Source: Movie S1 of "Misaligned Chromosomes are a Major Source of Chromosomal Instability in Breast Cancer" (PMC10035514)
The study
The authors examine cell division in human breast cancer, using tumour samples, patient-derived organoids and cell lines, to find out which kinds of mitotic error occur and how often.

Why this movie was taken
It is one of four example movies of dividing cells that go with a figure of time-lapse stills. The figure legend says the cells are T47D, an oestrogen receptor-positive human breast cancer line; the main text cites the same panel for Cal51 cells, so the line is not fully certain. No drug is mentioned for this panel. Histone H2B-mScarlet labels the DNA and EGFP-tubulin labels the microtubules, both endogenously tagged. Three panels show the same field: apparently H2B in grey (left), tubulin in grey (middle) and the merge (right; H2B red, tubulin green). Live imaging with a 40x objective, one frame every 2 or 5 min; T47D cells were imaged at 2 min for the counts, but the interval of this movie is not stated. No clock or scale bar is visible in the frames supplied.

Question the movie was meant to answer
How do the chromosomes and microtubules behave as a cell divides, and is any chromosome segregation error visible?

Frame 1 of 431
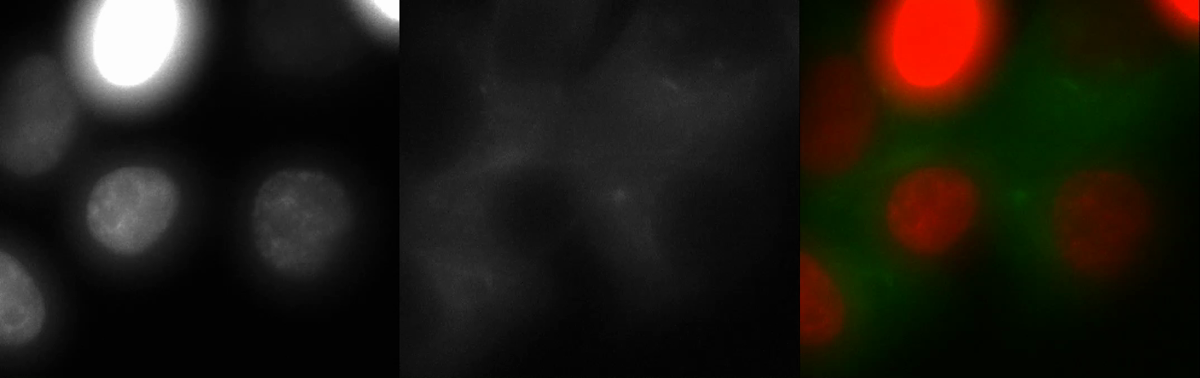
These breast cancer cells are in interphase, the state from which the movie will follow them into division. H2B-mScarlet, built into nucleosomes, shows smooth-edged oval nuclei with unevenly packed chromatin and darker patches that are probably nucleoli; no condensed chromosomes are resolved. EGFP-tubulin is dim and spread through the cytoplasm, and the nuclei appear as dark areas in it, as expected while intact envelopes keep tubulin out. No spindle is visible. A small tubulin focus between the two central nuclei could be a centrosome or a midbody remnant left by an earlier division; one frame cannot separate these.

Two nuclei, one of them cut off by the edge of the field, are far brighter than the rest and saturate the signal. The oval outline of the complete one does not suggest a metaphase plate, so these cells may simply carry more tagged H2B, though their chromatin state is hidden.

In a normal division, chromatin condenses, the envelope breaks down and microtubules from two poles capture kinetochores. The spindle checkpoint delays anaphase until kinetochores are attached, then the sister chromatids separate and the cell cleaves between them. Checkpoint signalling can miss merotelic attachments, in which one kinetochore is held from both poles, so a chromosome may lag, and bridges or extra poles are other possible faults. The movie asks whether any such error arises here.

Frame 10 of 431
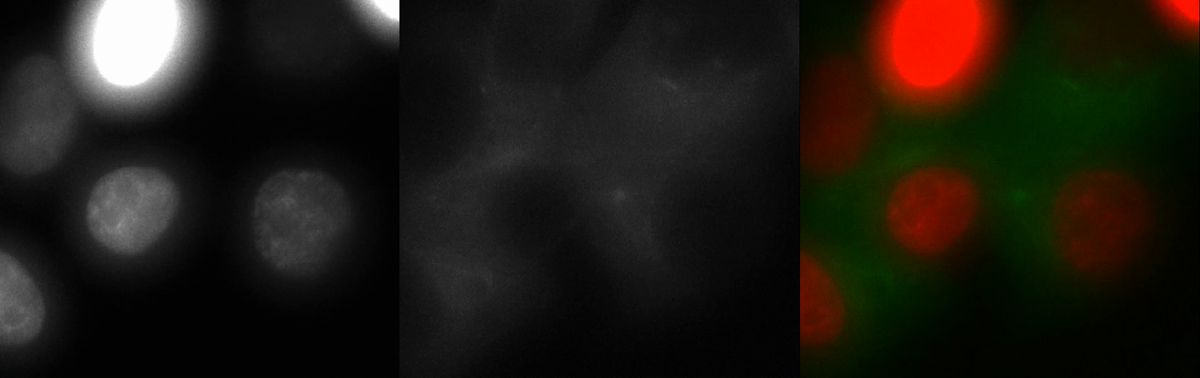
The cells stay in interphase, but these frames cannot show whether any of them is moving toward division, because they repeat a single image. Both central nuclei keep smooth outlines, H2B-dense patches and darker areas, so chromatin is not visibly condensed at this moment. Tubulin is low where the nuclei lie, which fits intact envelopes, and the cytoplasmic network shows no aster or spindle.

The small tubulin focus between the two central nuclei is therefore no better identified than before: its unchanged position and brightness say nothing about its stability. In other cells, centrosomes gather more γ-tubulin, nucleate more microtubules and move apart as mitosis approaches; whether this focus does so needs a later image. A midbody remnant remains possible.

The saturated nuclei keep their outlines for the same reason, and their chromatin stays hidden.

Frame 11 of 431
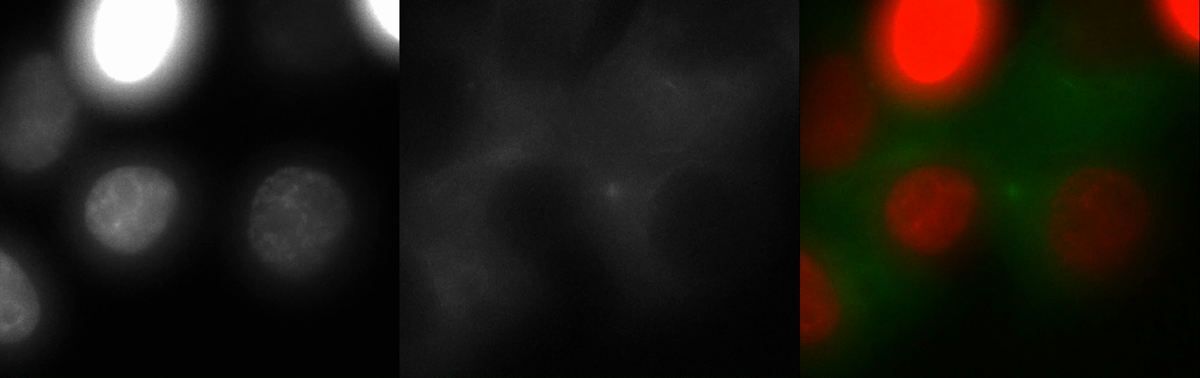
The cells remain in interphase, with no visible step toward division over what is probably one imaging interval. The dimmer central nucleus shows its H2B-dense specks a little more crisply, but its outline is still smooth and the specks have not merged into threads. A slight change in focus explains this as well as early chromatin condensation would, so it should not be read as prophase yet. Tubulin stays low over both central nuclei, consistent with intact envelopes.

The tubulin focus between these nuclei is still single and has formed no growing aster. It is slightly brighter and has shifted a little while the neighbouring nucleus stayed put, so it is a real, mobile structure in the cytoplasm; a centrosome would move this way, but a loose midbody remnant could too. A short, straight tubulin element in the cytoplasm above the dimmer nucleus also persists. It is probably a microtubule bundle, though a cilium or the remains of an intercellular bridge is possible. Neither structure shows spindle assembly, so chromosome segregation cannot yet be judged.

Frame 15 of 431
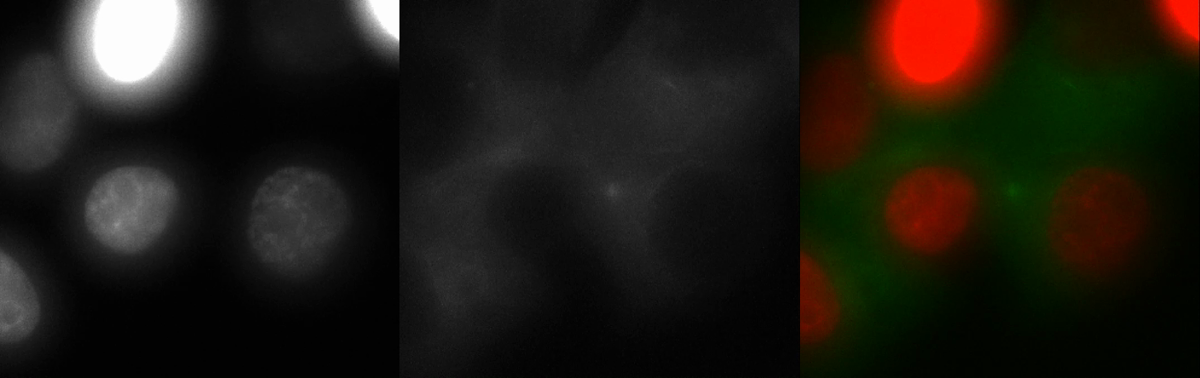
The cells remain in interphase, and nothing new can be read about their progress, because this is the same image held over several frames. The dimmer central nucleus keeps the same H2B-dense specks inside a smooth outline. Their failure to develop into threads is therefore not evidence against early prophase, nor does it favour a focus difference; both readings stay open. Nor can this pause place the cell in G1, S or G2.

Tubulin stays low over both central nuclei, consistent with envelopes that still exclude it. The tubulin focus between them is single, with no growing aster, so this image shows no sign of centrosome maturation or separation. It could still be an interphase centrosome or a midbody remnant. With no spindle or condensed chromosomes, there is still no segregation to assess.

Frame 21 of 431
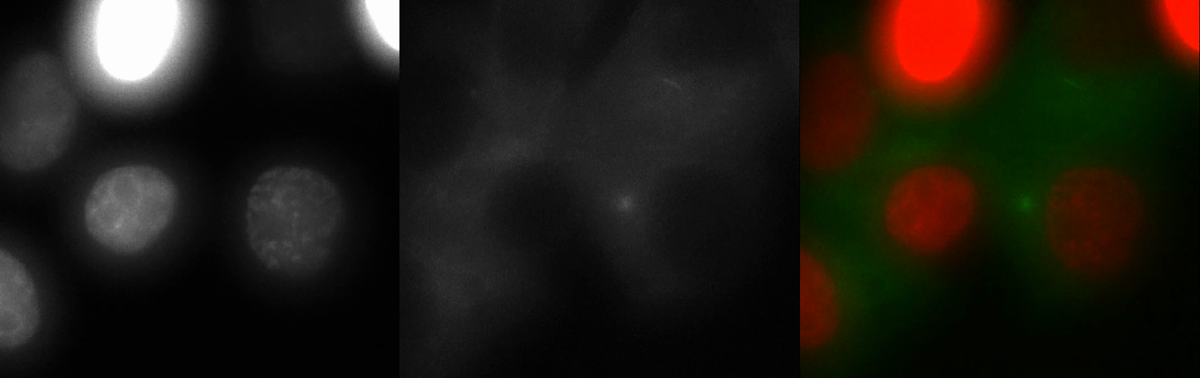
The dimmer central cell is probably entering prophase. Its chromatin now resolves into more distinct H2B-dense grains and short streaks, especially along the edge and lower part of the nucleus. The neighbouring nucleus keeps its smooth, patchy texture, so a field-wide focus change explains this poorly, although separate chromosomes are still not resolved.

The tubulin focus has moved to about half its former distance from this nucleus and is slightly brighter, with a faint halo. The nuclear edge facing it has flattened. This favours a centrosome over a midbody remnant: centrosomes in other cells recruit γ-tubulin before mitosis, and their microtubules, with dynein at the envelope, can draw them to the nucleus and deform it. That mechanism is inferred here. Only one focus is visible, so centrosome separation is not shown, and tubulin stays low over the nucleus, consistent with an intact envelope.

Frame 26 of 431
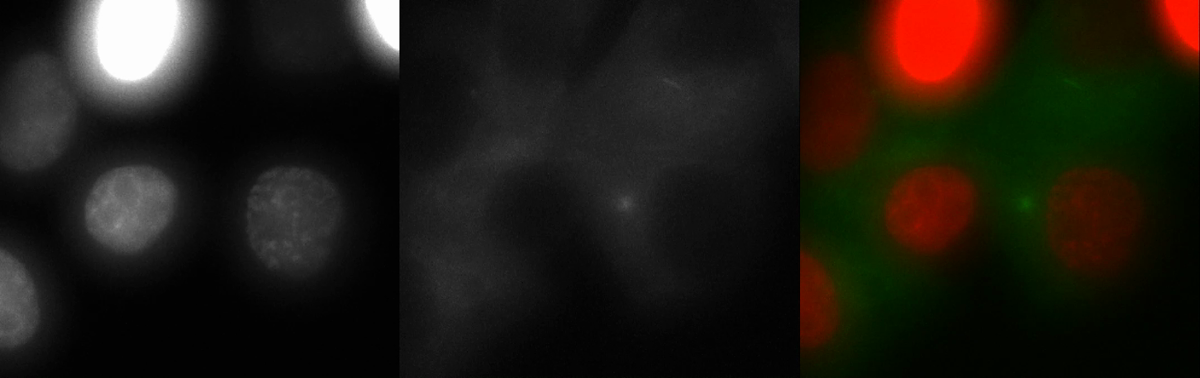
The dimmer central cell has not visibly advanced, because this is still the image in which its grains first sharpened. Its H2B-dense grains and short streaks lie inside a smooth nuclear outline, with no threads formed, and tubulin remains low over the nucleus, consistent with an intact envelope. Early prophase is still the likely reading, but nothing here strengthens it: coarse chromatin grains alone also fit late G2.

The tubulin focus beside the flattened nuclear edge stays single, with the same faint halo, so centrosome separation and aster growth are still not seen.

In living nuclei, grains usually shift or rotate slightly over several minutes. This identical pattern means that no biological time has passed: the movie holds each image for about ten frames. Pauses like this one therefore say nothing about how fast the cell is progressing. The neighbouring cells remain in interphase.

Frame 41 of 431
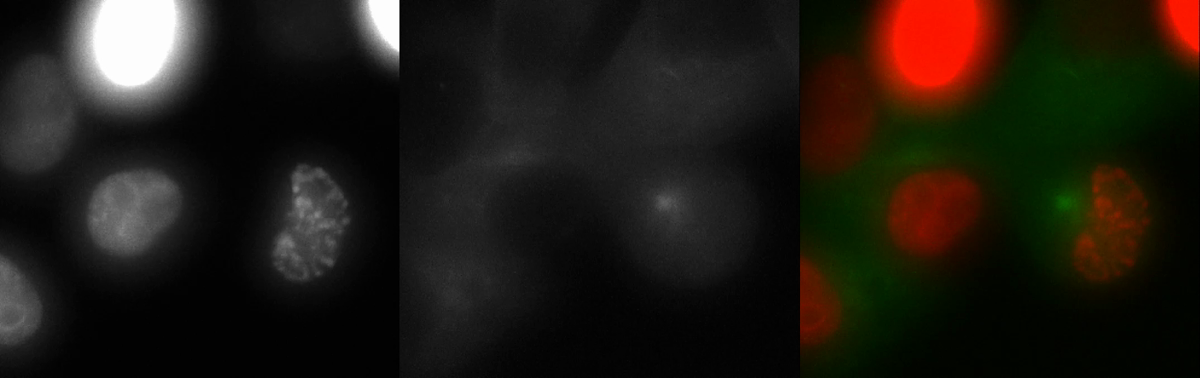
The dimmer central cell has entered prometaphase, which confirms the suspected prophase and identifies the tubulin focus as centrosomal. In the first step its chromatin became beaded along the nuclear edge while tubulin filled the nuclear area, rising from about three-quarters of the level in the surrounding cytoplasm to match it; the neighbouring nucleus stayed dark. The envelope had therefore very probably become permeable by then. In the second step its chromosomes resolved into short, bright rods, consistent with continued condensin-driven compaction, and the cell's tubulin now outlines a rounded body.

The centrosome has brightened into a small aster, and the chromosome mass curves around it in a crescent. Microtubules, through pushing, kinetochore capture or both, probably shape this arrangement; kinetochores are not labelled. Only one aster is resolved. Late centrosome separation, overlapping poles or a second pole out of focus could explain this, so it is not yet evidence of a monopolar spindle. Late separation would not be unusual: in tumour cell lines, centrosomes often separate after envelope breakdown (PMC9101661).

The changes come in two abrupt steps separated by identical frames, as expected if each image is repeated. The neighbouring nucleus stays in interphase.

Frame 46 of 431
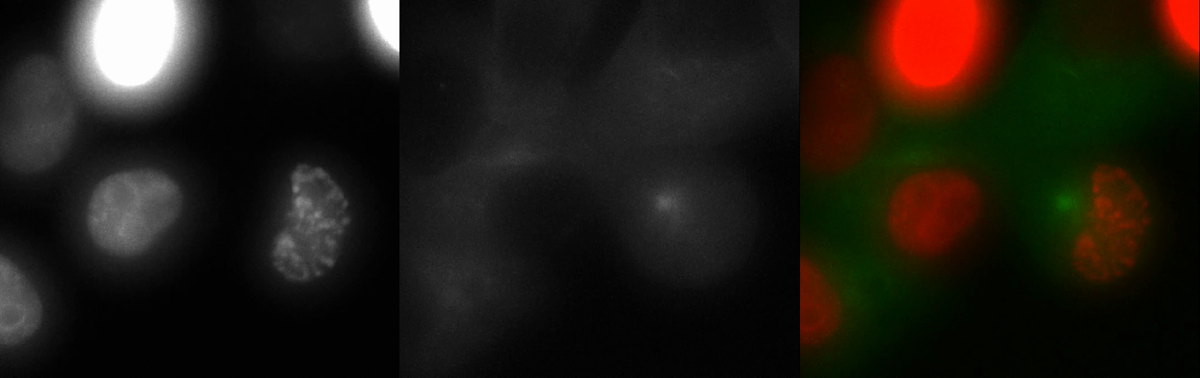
The dividing cell has not visibly advanced: every condensed chromosome keeps its place in the crescent around the single aster, which neither grows, moves nor splits. In other human cells, chromosomes jostle within seconds to minutes once microtubules reach them, so an arrangement held this exactly means one time point shown repeatedly, not a stalled prometaphase. It therefore gives no evidence of a mitotic delay or of a failure to separate centrosomes.

The H2B rods still lie within roughly the former nuclear outline, with no plate forming, so the cell is probably only just past envelope breakdown and few chromosomes are likely to have been pulled far by microtubules. The envelope itself is unlabelled, but tubulin is no longer kept out of the chromosome area, which is brighter than the cytoplasm around it, so late prophase with an intact envelope is very unlikely. A second pole remains unseen, and segregation cannot yet be judged. The neighbouring cells stay in interphase.

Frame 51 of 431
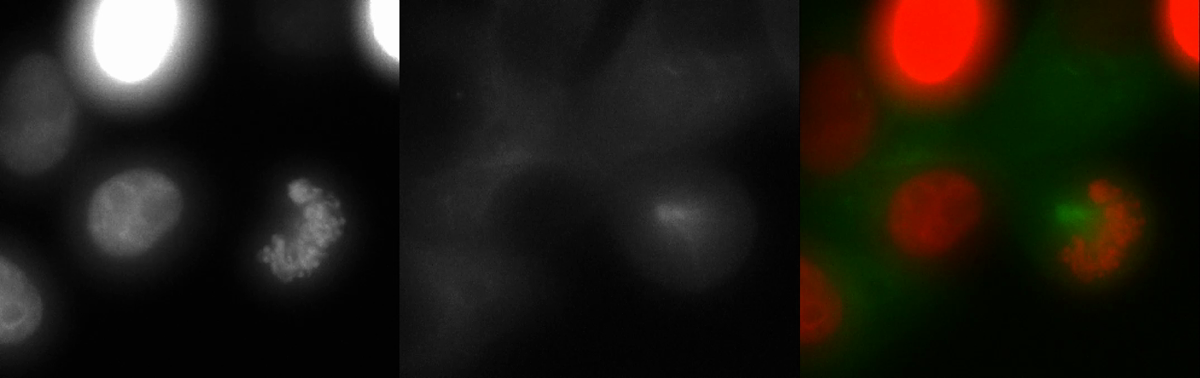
The cell is further into prometaphase, and microtubules are probably reorganising its chromosomes. The H2B rods have left the former nuclear outline and packed into a thicker, tighter crescent, its concave side wrapped around the tubulin. This rearrangement implies that the envelope no longer confines them.

The compact aster has lengthened into a short bar reaching into the hollow of the crescent, with fainter fibres running on toward the chromosomes. The bar could be two poles starting to separate, with kinesin-5 (Eg5) probably sliding antiparallel microtubules apart, or one pole with a bundle of microtubules directed at the chromosomes. Two distinct poles are not resolved. In other human cells, chromosomes often form a ring or arc around the young spindle before congressing, so this crescent fits normal early prometaphase, though a monopolar arrangement is not excluded.

A rounded chromatin clump at one tip of the crescent is probably several overlapping chromosomes. It is not a segregation error, since no sisters have separated.

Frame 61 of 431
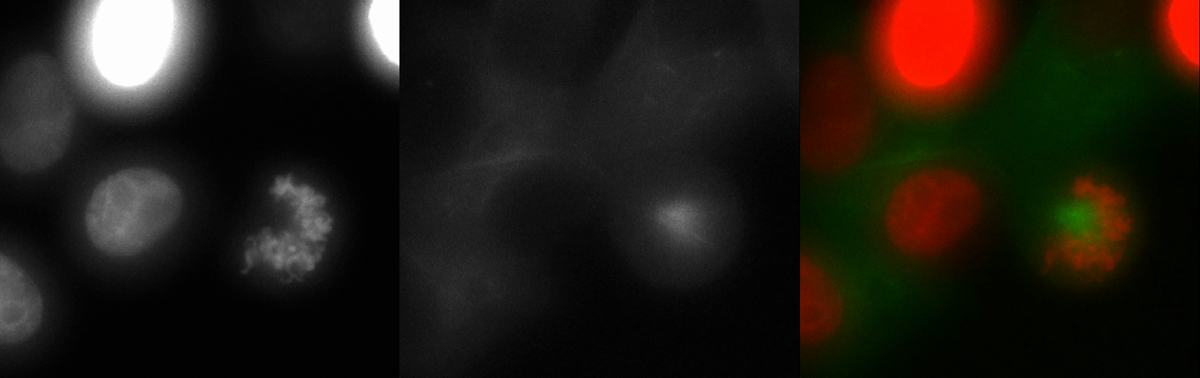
The cell is building more spindle in prometaphase, and its chromosomes are closing round it. The short tubulin bar has become a broader, brighter mass that sits deeper in the hollow of the crescent, with fibres fanning toward the chromosomes. Continued nucleation at the centrosomes, probably with microtubules growing near chromatin, would explain this. Two poles are still not resolved: they may be close together, or the spindle may be tilted, so bipolarity is undecided.

The lower arm of the crescent has thickened and curled further round the tubulin, as expected for the open chromosome ring that often precedes congression in other human cells. The rounded clump at the upper tip has loosened into a ragged end, which supports overlapping chromosomes over a fused mass. A thin chromatin strand at the other tip is probably a chromosome arm lying outward; with sisters still unseparated, it is not a lagging chromosome.

The cell holds still for about ten frames and then jumps, so this is probably a single imaging interval.

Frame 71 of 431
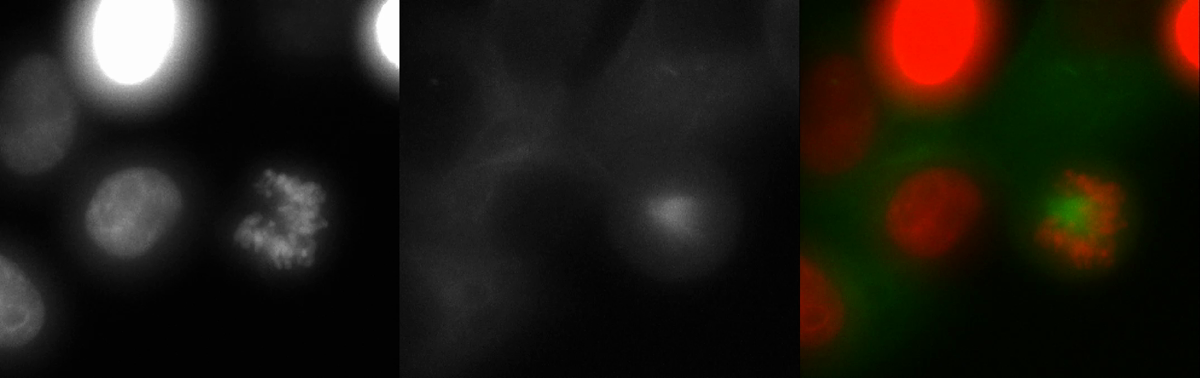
The cell is still in prometaphase, and its chromosomes are gathering more tightly around the growing spindle. Both arms of the crescent have drawn in, and H2B-labelled chromatin now bulges into the hollow, leaving a narrow gap open toward the interphase neighbour. Kinetochore capture, with dynein and depolymerising microtubules pulling chromosomes inward, probably drives this. The thin strand at the lower tip is no longer separate, which supports reading it as an outlying chromosome arm.

Short chromatin fingers point outward along the far edge. In other human cells, chromokinesins push arms away from the poles while kinetochores face the spindle, so this layout may show that balance, although kinetochores are unlabelled.

Tubulin now forms a broad wedge, wide at one edge and tapering into the chromosomes. The wide edge could hold two close poles, but neither is resolved, so bipolarity remains open. No metaphase plate has formed and no sisters have separated, so segregation cannot be judged.

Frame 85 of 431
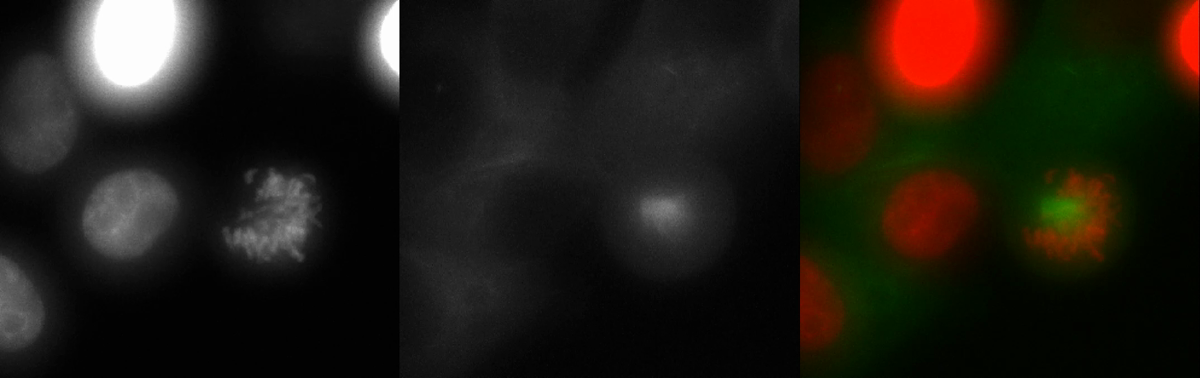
The cell remains in prometaphase, with its chromosomes now being drawn in among the spindle microtubules. In one abrupt step, much of the hollow filled with thin, roughly parallel H2B streaks running from the main mass toward the tubulin. Chromosomes are probably being captured and pulled along microtubules, their arms trailing in line with the fibres, although chromosomes entering the focal plane could add to this.

Individual rods and curved arms are clearer at the periphery, where they still splay outward, so the set is far from a plate. A small, curved piece of chromatin at the upper tip now looks detached from the mass. It is probably a chromosome yet to congress, possibly joined out of focus; it is neither a lagging chromosome nor proof of a fragment.

The tubulin wedge has condensed into a brighter, flatter bar, suggesting microtubules are bundling along one axis. Its ends could be two poles, but they are not resolved, so bipolarity stays undecided, and no sisters have visibly separated.

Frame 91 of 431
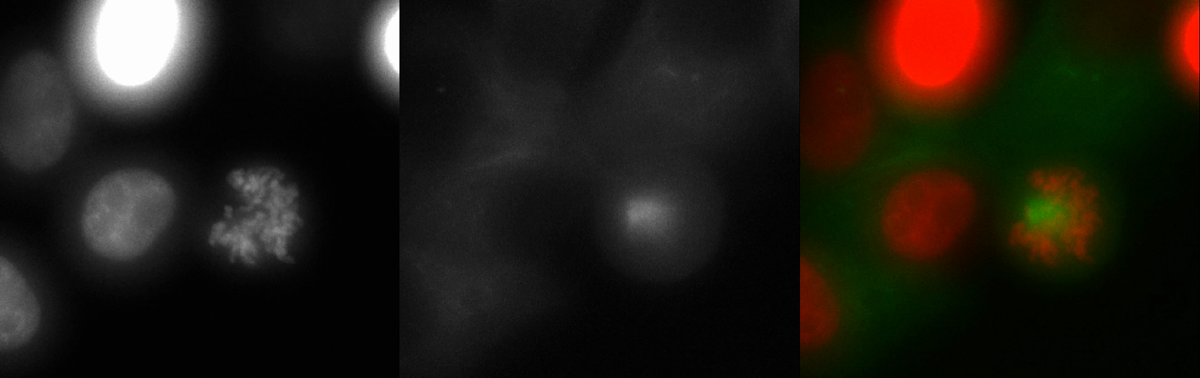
The cell is still in prometaphase, and its chromosomes have rearranged without forming a plate. In one abrupt step the parallel H2B streaks gave way to short, knobby chromosomes around a hollow that again opens toward the interphase neighbour. The streaks lasted only one time point, so my reading of chromosomes trailing along fibres was too firm; movement during exposure or a focus change could also explain them.

The curved piece at the upper tip is no longer separate, and the splayed arms on the far side have drawn in, which favours an outlying chromosome over a fragment. A small H2B-positive body now sits in the hollow beside the tubulin, probably a chromosome or arm near a pole and awaiting congression.

Tubulin is brightest at the open side and fades into the chromosomes. This weakens the idea of poles at both ends of the bar; close or vertically stacked poles remain possible, as does monopolarity. The rounded cell body has shifted with its chromosomes toward its neighbour, so that displacement is not spindle-driven congression.

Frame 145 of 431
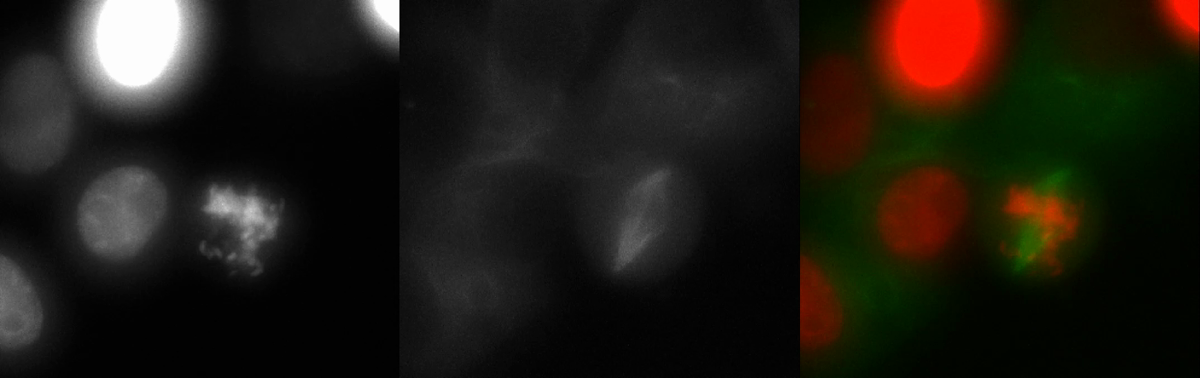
The cell has built a bipolar spindle, which rules out the monopolar arrangement left open earlier. Its chromosome crescent first cleared its hollow, then closed into a rosette with arms radiating outward around a compact tubulin core. In other human cells, kinetochores in such a rosette lie along the sides of microtubules, which favours alignment and bi-orientation (PMC5832872). The core became oval, then in one time point gave way to a long spindle with fibres converging at two ends, more than twice the core's length. The cell's tubulin signal hardly changed across that step, and a ring seen face-on around a core is what a spindle looks like end-on. A steeply tilted spindle swinging into the imaging plane is therefore the likelier main cause, with Eg5-driven pole separation probably contributing. Tilt would also explain why two poles stayed hidden, and the spindle may already have been bipolar inside the rosette.

Most chromosomes now form a ragged band across the spindle, while several small H2B-positive pieces trail toward the lower pole. These are probably chromosomes still congressing, though part of a tilted ring could look similar. The sisters have not visibly separated, so this is late prometaphase, and the pieces are not lagging chromosomes.

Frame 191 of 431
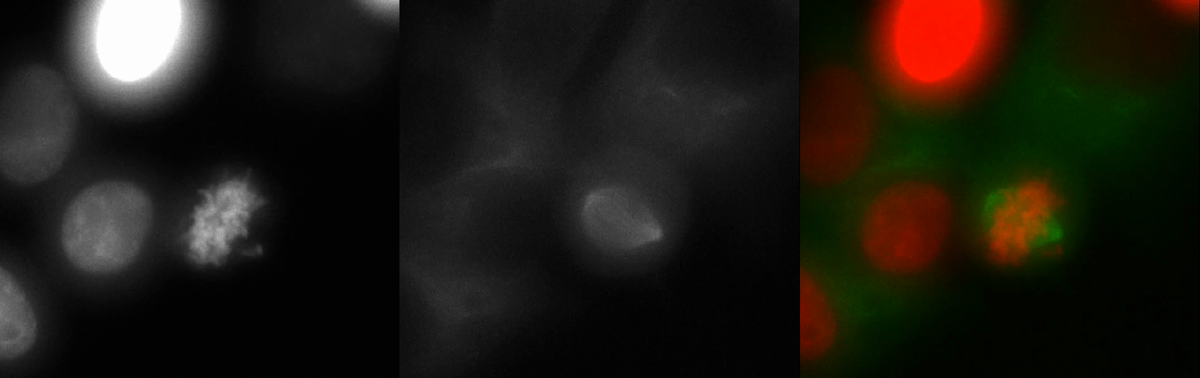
The cell is completing congression on a shorter spindle that is turning as a unit. Most H2B pieces that trailed toward the lower pole have joined the main mass, supporting their reading as late-congressing chromosomes. The mass passed through a broad, splayed stage and is now a thick, ragged plate across the spindle, as expected if most kinetochores are bi-oriented.

The long spindle has become a compact oval with two tubulin-rich poles. Tension from bi-oriented kinetochores could have shortened it, though tilt could contribute. Its axis has swung progressively, bringing one pole toward the interphase neighbour. Cortical dynein pulling on astral microtubules probably turns it, but rotation of the whole rounded cell is not excluded.

One small chromosome, or perhaps two overlapping, stays beside the opposite pole and has moved round with it, suggesting attachment there. It probably lacks bi-orientation, which would keep the spindle checkpoint active. With no anaphase, it is an unaligned chromosome, not yet a segregation error.

